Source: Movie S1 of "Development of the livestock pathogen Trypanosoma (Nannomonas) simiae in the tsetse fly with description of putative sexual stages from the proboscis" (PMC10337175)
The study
The authors infect tsetse flies (Glossina pallidipes) with cultured procyclic forms of the livestock parasite T. simiae (strain TV008), dissect the flies weeks later, and study the trypanosomes in the midgut, proventriculus and proboscis by microscopy and cell measurements.

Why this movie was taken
It is part of the basic description of proboscis infection, showing parasites live in the dissected mouthparts. The film opens with a blue title card reading "Tsetse fly labrum infected with Trypanosoma simiae"; the last frame is a single-panel light-microscope view. The labrum is a component of the proboscis. Proboscides were dissected in a drop of saline and teased apart. There appears to be no fluorescent marker; colours seem to be those of the light image. Flies in this part of the study were fed wild-type parasites and dissected 19-28 days after infection, but the exact day and parasite line for this clip are not stated. Magnification, frame interval and scale are not given.

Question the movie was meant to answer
Where are trypanosomes in the infected labrum, how are they arranged, and how do they behave?

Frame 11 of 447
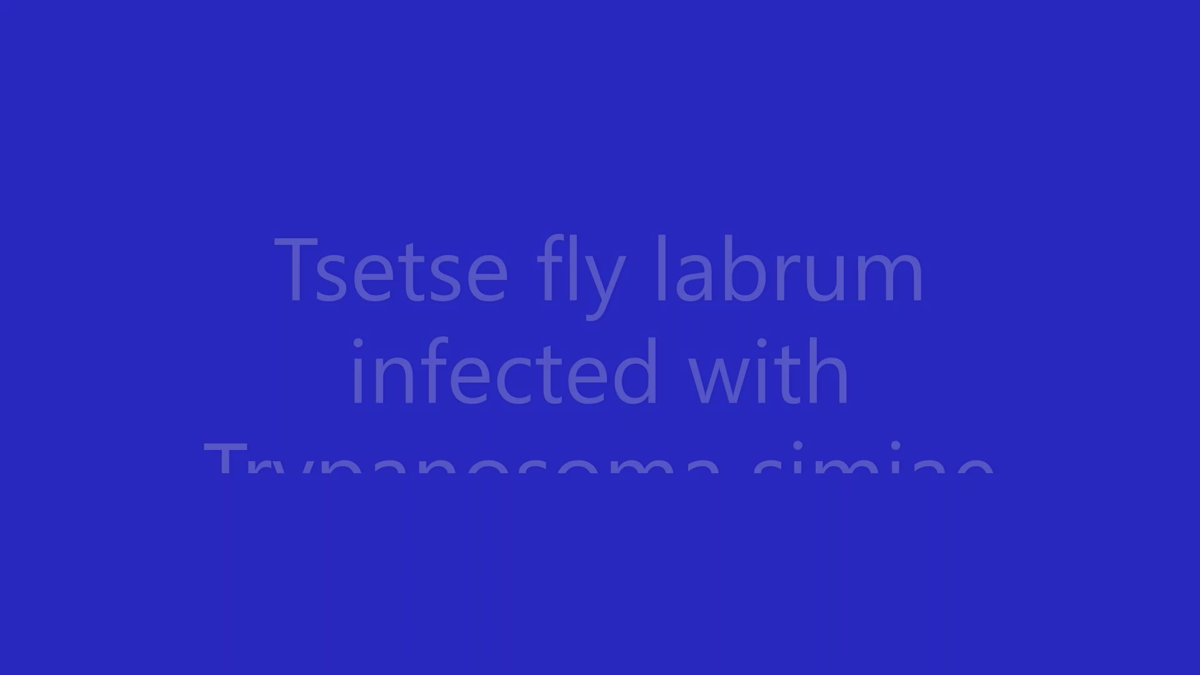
The system is a tsetse fly's mouthpart colonised by *Trypanosoma simiae*, a single-celled parasite that must mature in the fly before it can infect a pig or other mammal. The labrum is a stiff cuticular gutter that zips together with the labium to form the food canal through which blood is sucked; the separate, finer hypopharynx carries saliva outward (PMC5606065). In the related *T. congolense*, parasites multiply in the midgut, move forward through the proventriculus as trypomastigotes, and become epimastigotes in the proboscis. There they attach to the cuticle through hemidesmosomes and multiply (PMC3384477). Attachment probably keeps them from being washed away by each blood meal, while some descendants enter the hypopharynx through its open tip and mature there into most of the metacyclics that leave with saliva. *T. simiae* probably follows a similar route.

A free trypanosome swims by flagellar waves that usually start at the tip, pulling the cell flagellum-first (PMC4752354). An anchored cell would instead wriggle about a fixed point, so motion can help separate attached from swimming parasites.

This frame shows only the title, naming the tissue and parasite. It establishes an infected labrum, but parasite number, position, attachment and motility cannot yet be judged.

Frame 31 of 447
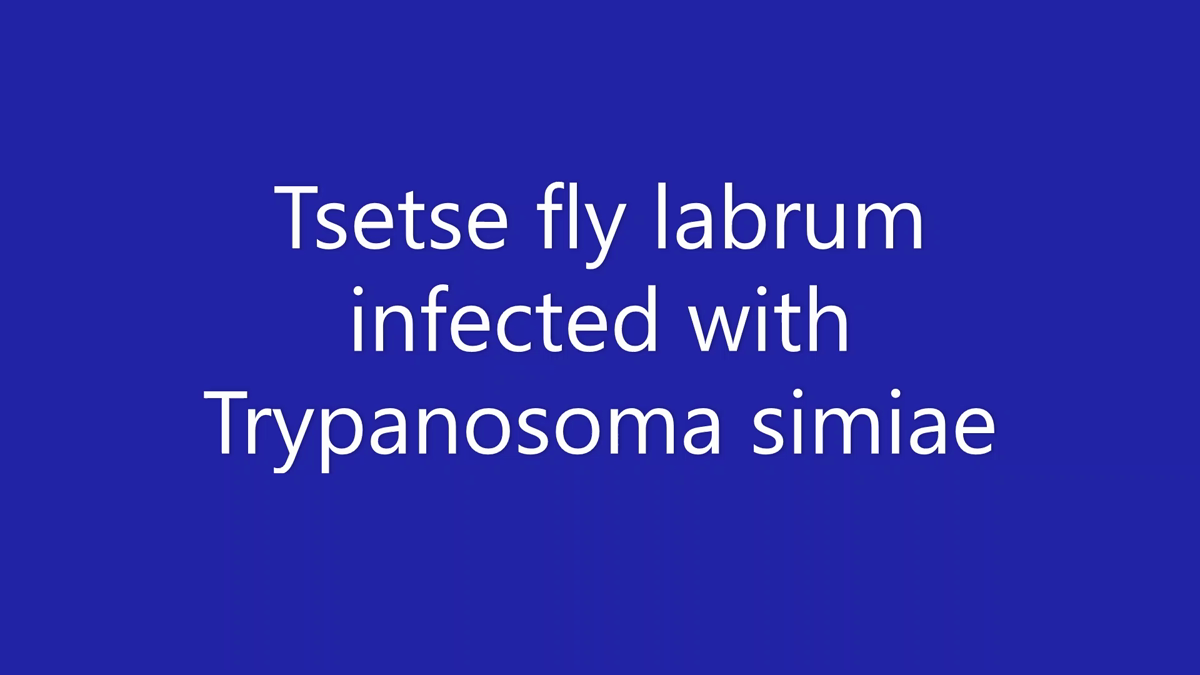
No parasite or fly tissue is visible yet. The title has only finished appearing, so this interval says nothing about how *T. simiae* behaves in the labrum, and its attachment and motility remain untested.

What the title does fix is the stage of infection to expect. Trypanosomes in the labrum have already left the midgut, passed the proventriculus and travelled forward into the mouthparts, a journey that in this study had 19–28 days to unfold if the clip comes from the flies described. By that age a proboscis infection could be well grown: in *T. congolense*, proboscis epimastigotes lengthen with time, and extremely long cells with stiff posterior ends appear from about day 19 (PMC3384477). Finding parasites in the labrum would not by itself show that the fly is infectious, because in *T. congolense* most cells mature into metacyclics only after entering the hypopharynx, a separate tube.

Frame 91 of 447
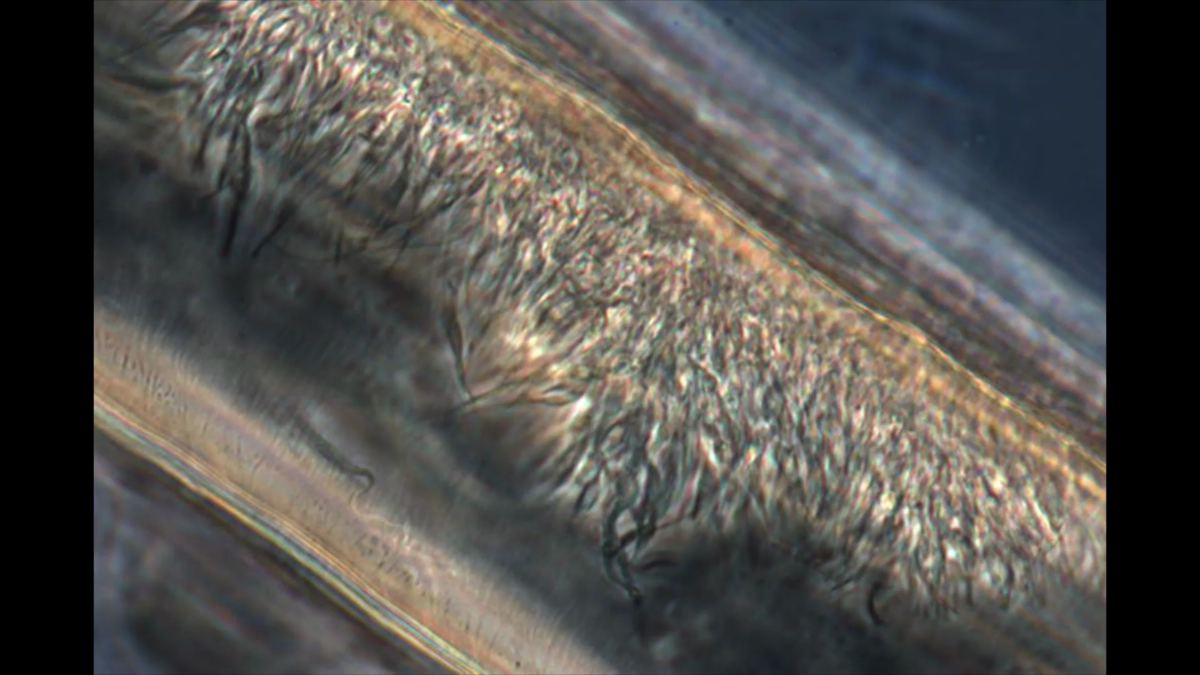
*T. simiae* has built a dense colony inside the labrum: hundreds of slender trypanosomes are packed side by side along one cuticular wall, with many pointing into the food canal. The other wall looks almost bare in this focal plane, with one curved cell near it that could be a parasite. Such crowding on one side suggests that founder cells anchored there and their offspring attached alongside them, although repeated settlement at a favourable site could give the same pattern.

The shared orientation fits attachment by the flagellum, as in *T. congolense*, but the junctions are not resolved. At the colony's edge, loose tufts of longer-looking cells reach into the canal; these may be less firmly held or attached to neighbours. The mass spans much of the canal's visible width, so it could obstruct blood flow, as proposed for *T. congolense* infections. A single view of the tissue cannot yet show motility.

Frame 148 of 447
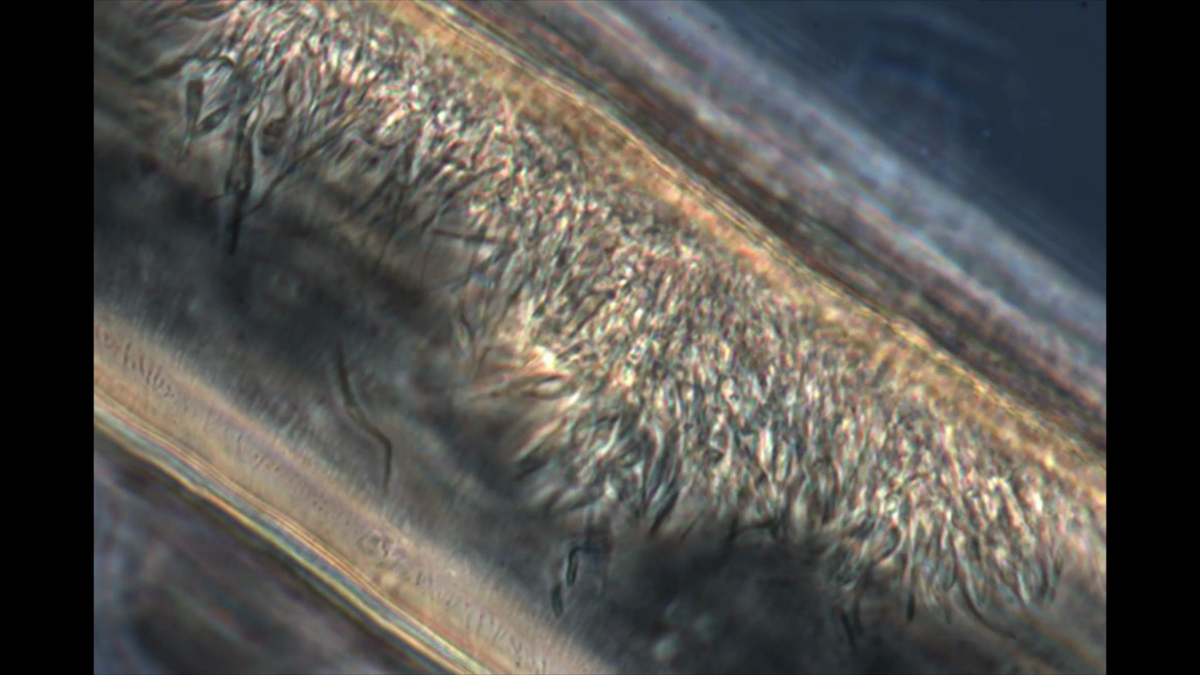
The parasites are alive and moving, yet the colony holds its place. Individual trypanosomes bend and shift from one new picture to the next, while the band along the cuticle keeps its position and overall outline. Movement also grows with distance from the cuticle: the texture near the wall changes least and the canal-facing edge most, although cells next to the wall are hardest to resolve. This fits anchorage near the wall with freer cell bodies wriggling. Dynein motors bending the flagellar axoneme probably drive it, with anchorage and crowding preventing it from becoming travel. New pictures come only every six frames, so single flagellar beats are not resolved.

Cells at the canal-facing edge have more room. One tuft repeatedly coils, arches and regroups, and its long projection is much reduced by now; cells may have folded back, detached or left focus. Another tuft carries a straight, dark spike that swings from side to side without changing length, so projecting cells are not all flexible.

The lone curved cell near the opposite wall is now clearly a slender trypanosome: its thin end hooks repeatedly, then the cell straightens into a long wave with little net travel. It may be tethered there, or free but swimming poorly.

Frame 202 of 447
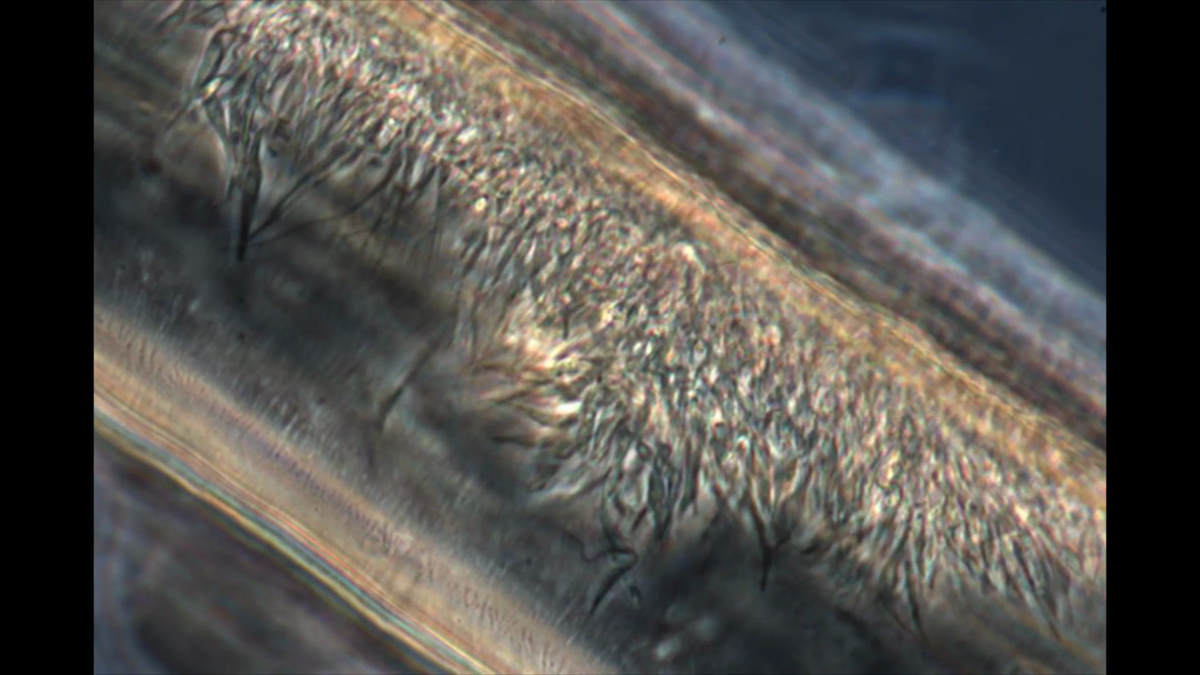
The colony stays anchored while its canal-facing cells keep flexing. The packed layer neither opens lasting gaps nor slides along the cuticle, although its trypanosomes constantly change shape, so their movement still does not become collective travel.

The lone trypanosome now looks more like a tethered cell than a poor swimmer. The end nearer the opposite wall stays within a small fraction of the cell's length while the rest of the body straightens, bends and swings over toward the colony, reversing its tilt. A flagellum beating against a fixed point would do this, though no attachment is resolved and part of the cell blurs.

At the colony edge, a few cells cross, swing sideways, loop like hairpins and stretch out again, so the earlier shortened projection need not have meant detachment. In the other tuft, the spike remains straight while a slender neighbouring strand meets it partway along, crosses past it, and then meets its tip. Such sliding fits independent cells overlapping or touching in passing better than cells firmly stuck at their tips. The spike resembles the long, rigid posterior end described for *T. congolense* proboscis epimastigotes (PMC3384477), but its identity here is a guess. No cell is clearly seen leaving or dividing.

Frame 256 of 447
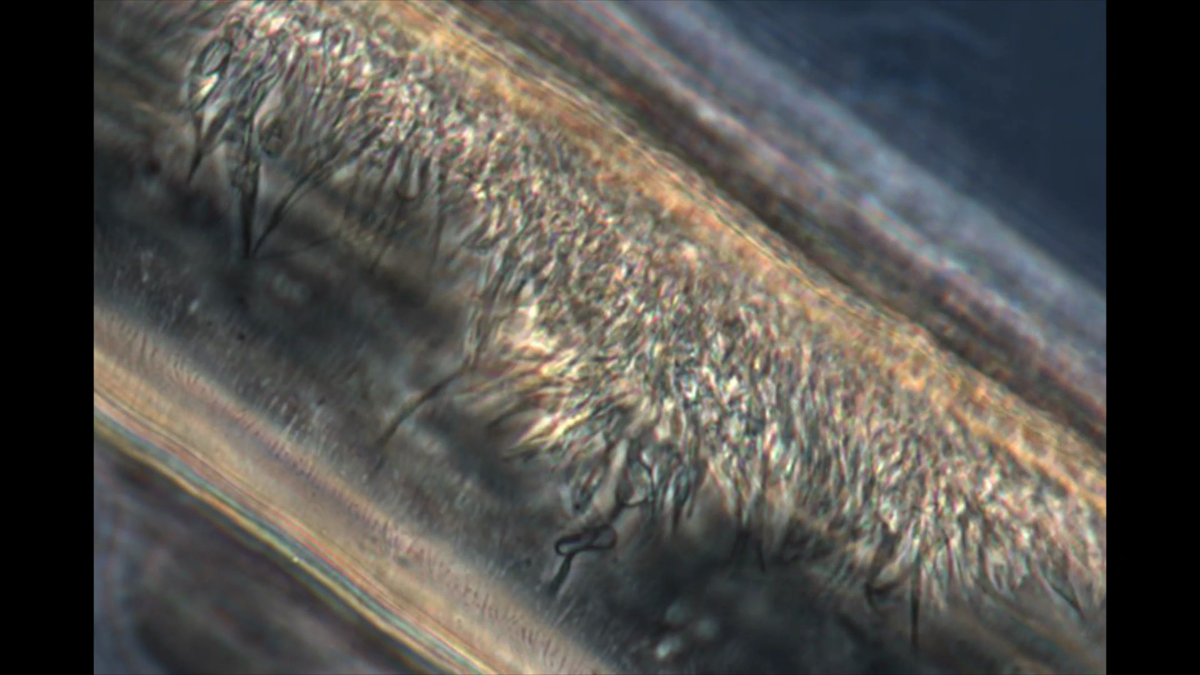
The colony's canal-facing cells keep rearranging without leaving, which suggests that their attachments let the bodies swing but not escape. Beside the canal, the restless tuft shows this best: its cells hook, stretch toward the opposite wall, coil up and now form an open loop with a short tail, staying over the same stretch of colony. The reversals fit flagellar bending in cells held at one end, rather than steady growth or retreat of the tuft.

The persistent tuft's spike swings like a rod while the neighbouring strand first crosses it, poking out on its far side, and later meets its tip again. The strand and spike therefore move independently, so their meeting point need not be a lasting junction. Cells at the tuft's outer side draw together into a second, shorter point, where overlap could again mimic contact.

The lone trypanosome bends into an S, then a long arc whose upper end reaches close to the colony's edge. Its lower end still keeps to the same small area near the opposite wall, which supports tethering on that side. The upper end may touch edge cells when it swings over, but it has moved too widely to look fixed there.

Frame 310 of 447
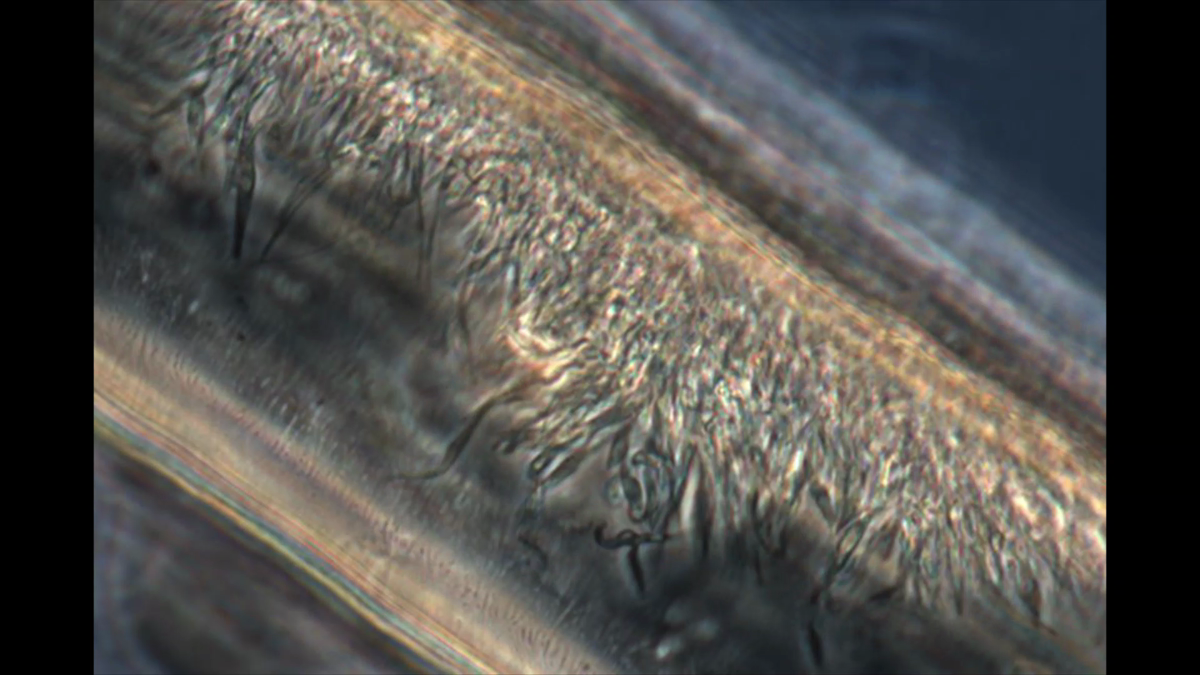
The lone trypanosome still looks tethered near the opposite wall, with its other end swinging among or in front of the splayed cells at the colony edge. The body passes from an arc through a straighter shape into an S, yet the end near the wall moves less than the end at the colony. The cell is now seen to be thick toward the colony and drawn out into a thin tail toward the wall. If *T. simiae* attaches by its flagellum, as *T. congolense* does, the thin, steadier end would be the flagellar one; this is a guess, because neither end can be identified and no junction is resolved.

Contacts between tuft cells are temporary. In the persistent tuft, the spike keeps its place, but the neighbouring strand draws away from its tip and the shorter outer point loosens, so at least some convergence was brief contact or overlap. The restless tuft stretches out, then folds into a hooked crosspiece. A fine thread beside it hangs from a cell at the colony edge, and the faint curled form now seen there is probably its far part rather than a released cell. The packed layer remains anchored.

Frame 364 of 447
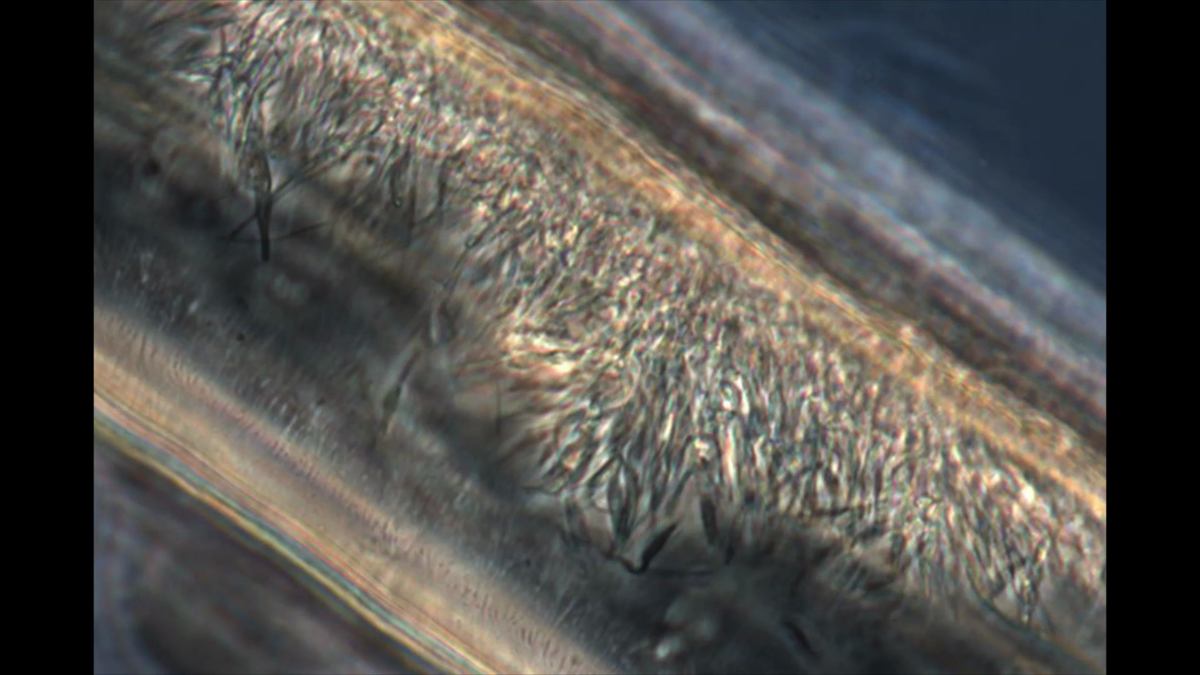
The restless tuft's cells stay at the colony edge while their free parts repeatedly unfold and bend. They open from the hooked crosspiece into an angular frame and reach obliquely into the canal; then a V forms beyond the edge. One arm of the V is thin and runs without a visible break through the apex into a thick arm, so the V is probably a single trypanosome sharply bent, though two touching cells could look similar. A very fine thread passes near its apex and could be a free flagellum or a thin cell end.

The persistent tuft's spike tilts to each side like a rigid rod, with bending only behind it, where it joins a thicker body. That fits a stiff cell end on a flexible, held base. The neighbouring strand swings from well clear of the spike to lie right across it, so the fine threads now on both sides belong at least partly to a crossing cell.

A second dark, rod-like cell end swings briefly into view in the canal beyond this tuft and leaves again; whether that cell swims or is held out of view is unknown. The lone trypanosome keeps its thin tail pointing toward the opposite wall while its thick body swings against the colony, then blurs. The packed layer remains anchored.

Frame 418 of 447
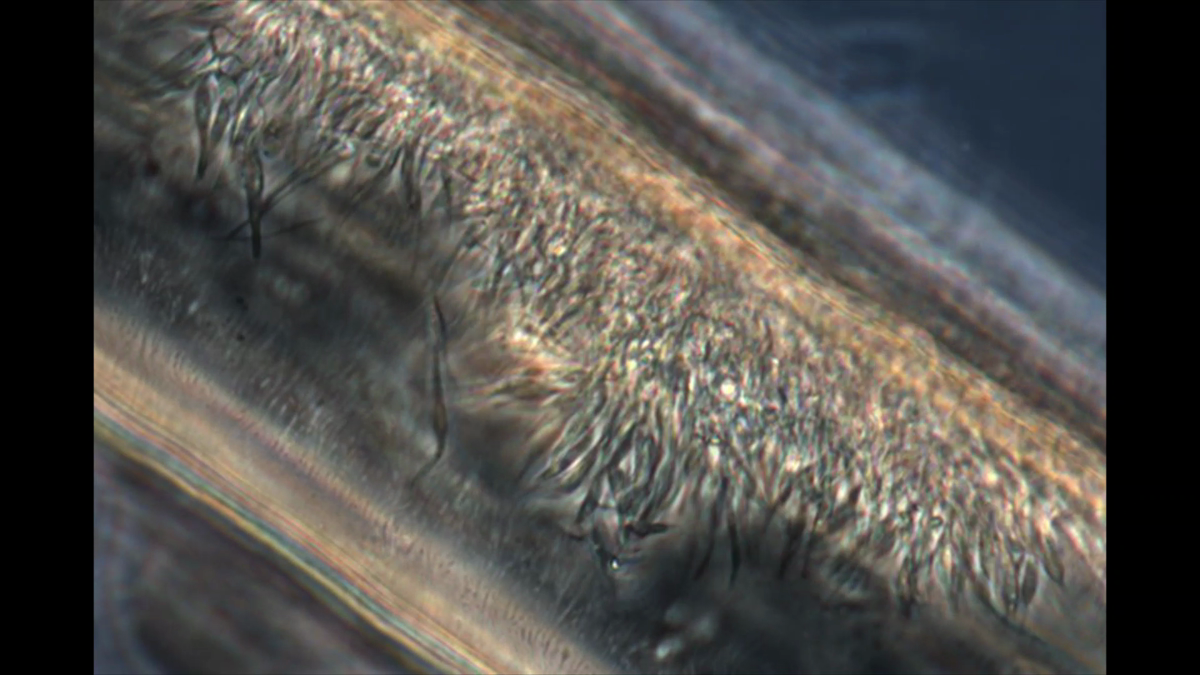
The colony's edge cells stay held while their free parts keep folding and unfolding. In the restless tuft, the V rounds into a hook and then a tight S as one continuous curve, as a single bending trypanosome would, before drawing back into a short, tangled group with one thick cell lying crosswise. A bright point now at the tuft's tip could be a sharply bent or end-on cell part, or a trapped particle; it appeared as the focus briefly shifted.

The persistent tuft keeps its straight spike, and the slender strand lies across it throughout, while neighbouring cells on its outer side arch and gather into a second point again. Such recurrence suggests that bases held close together let free ends meet repeatedly, although overlap remains possible.

The lone trypanosome first swings away from the colony until it lies out in the canal with its tilt reversed, so it is not held at the colony edge. It then swings back beside the colony and lines up end to end with a spindle-shaped edge cell, making the two look like one long parasite. Its thin tail still bends toward the opposite wall, near where it has been all along, so tethering on that side remains likely but unproven. The packed layer still wriggles in place, with no clear release or division.

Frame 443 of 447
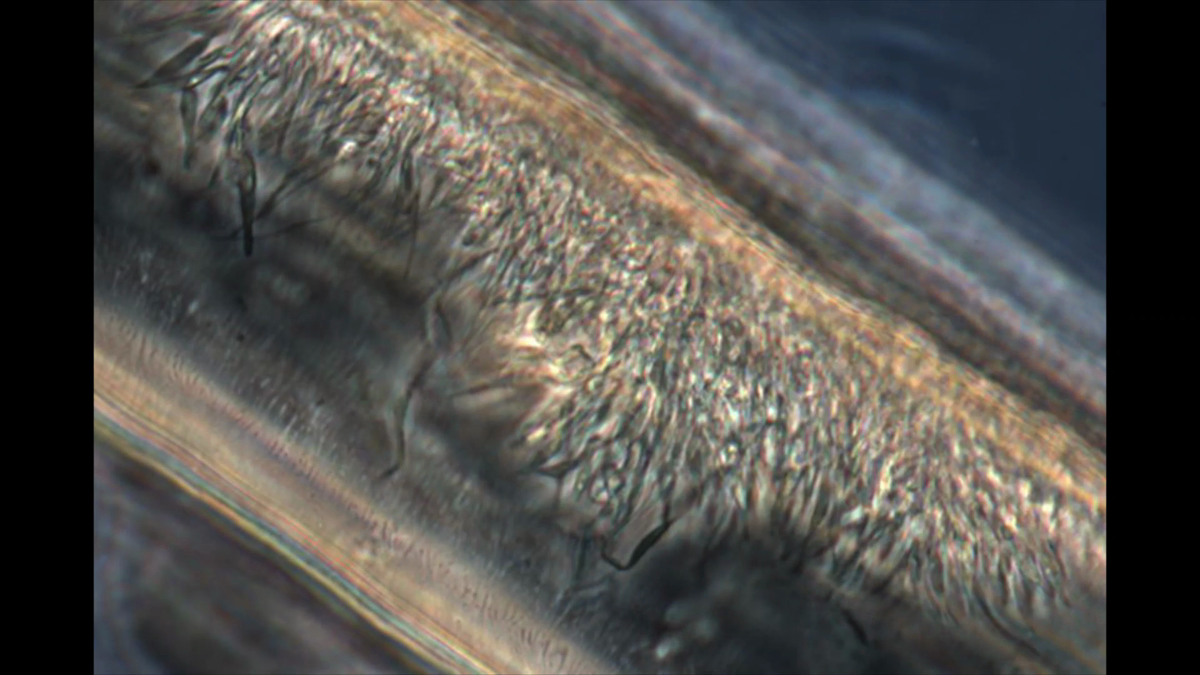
The colony ends the clip as it began, anchored as a layer and restless at its free edge. In the restless tuft, the tangle stretches obliquely into the canal, draws back, and leaves one thick trypanosome bent sharply, its thin part and its thick body meeting in a V. The same form seen earlier was therefore probably one bent cell too. A flagellar bend acting on a cell held at one end would produce this. The bright point vanishes as the tuft moves, favouring a briefly end-on or folded cell part over a trapped particle, though a particle could have left focus.

The lone trypanosome gives good evidence of tethering near the opposite wall: its thin end there moves little while its other end swings from the colony's edge to in among the splayed cells and out again toward the canal. The body straightens, kinks into an elbow, then relaxes into a wave. Attachment itself is still not resolved. The persistent tuft holds its stiff spike while the crossing strand pulls back and outer cells splay apart again.

A slender form appears in the canal beyond the edge, but it could be a cell projecting from below focus, so release remains unproven. Division and maturation to metacyclics are also not shown.

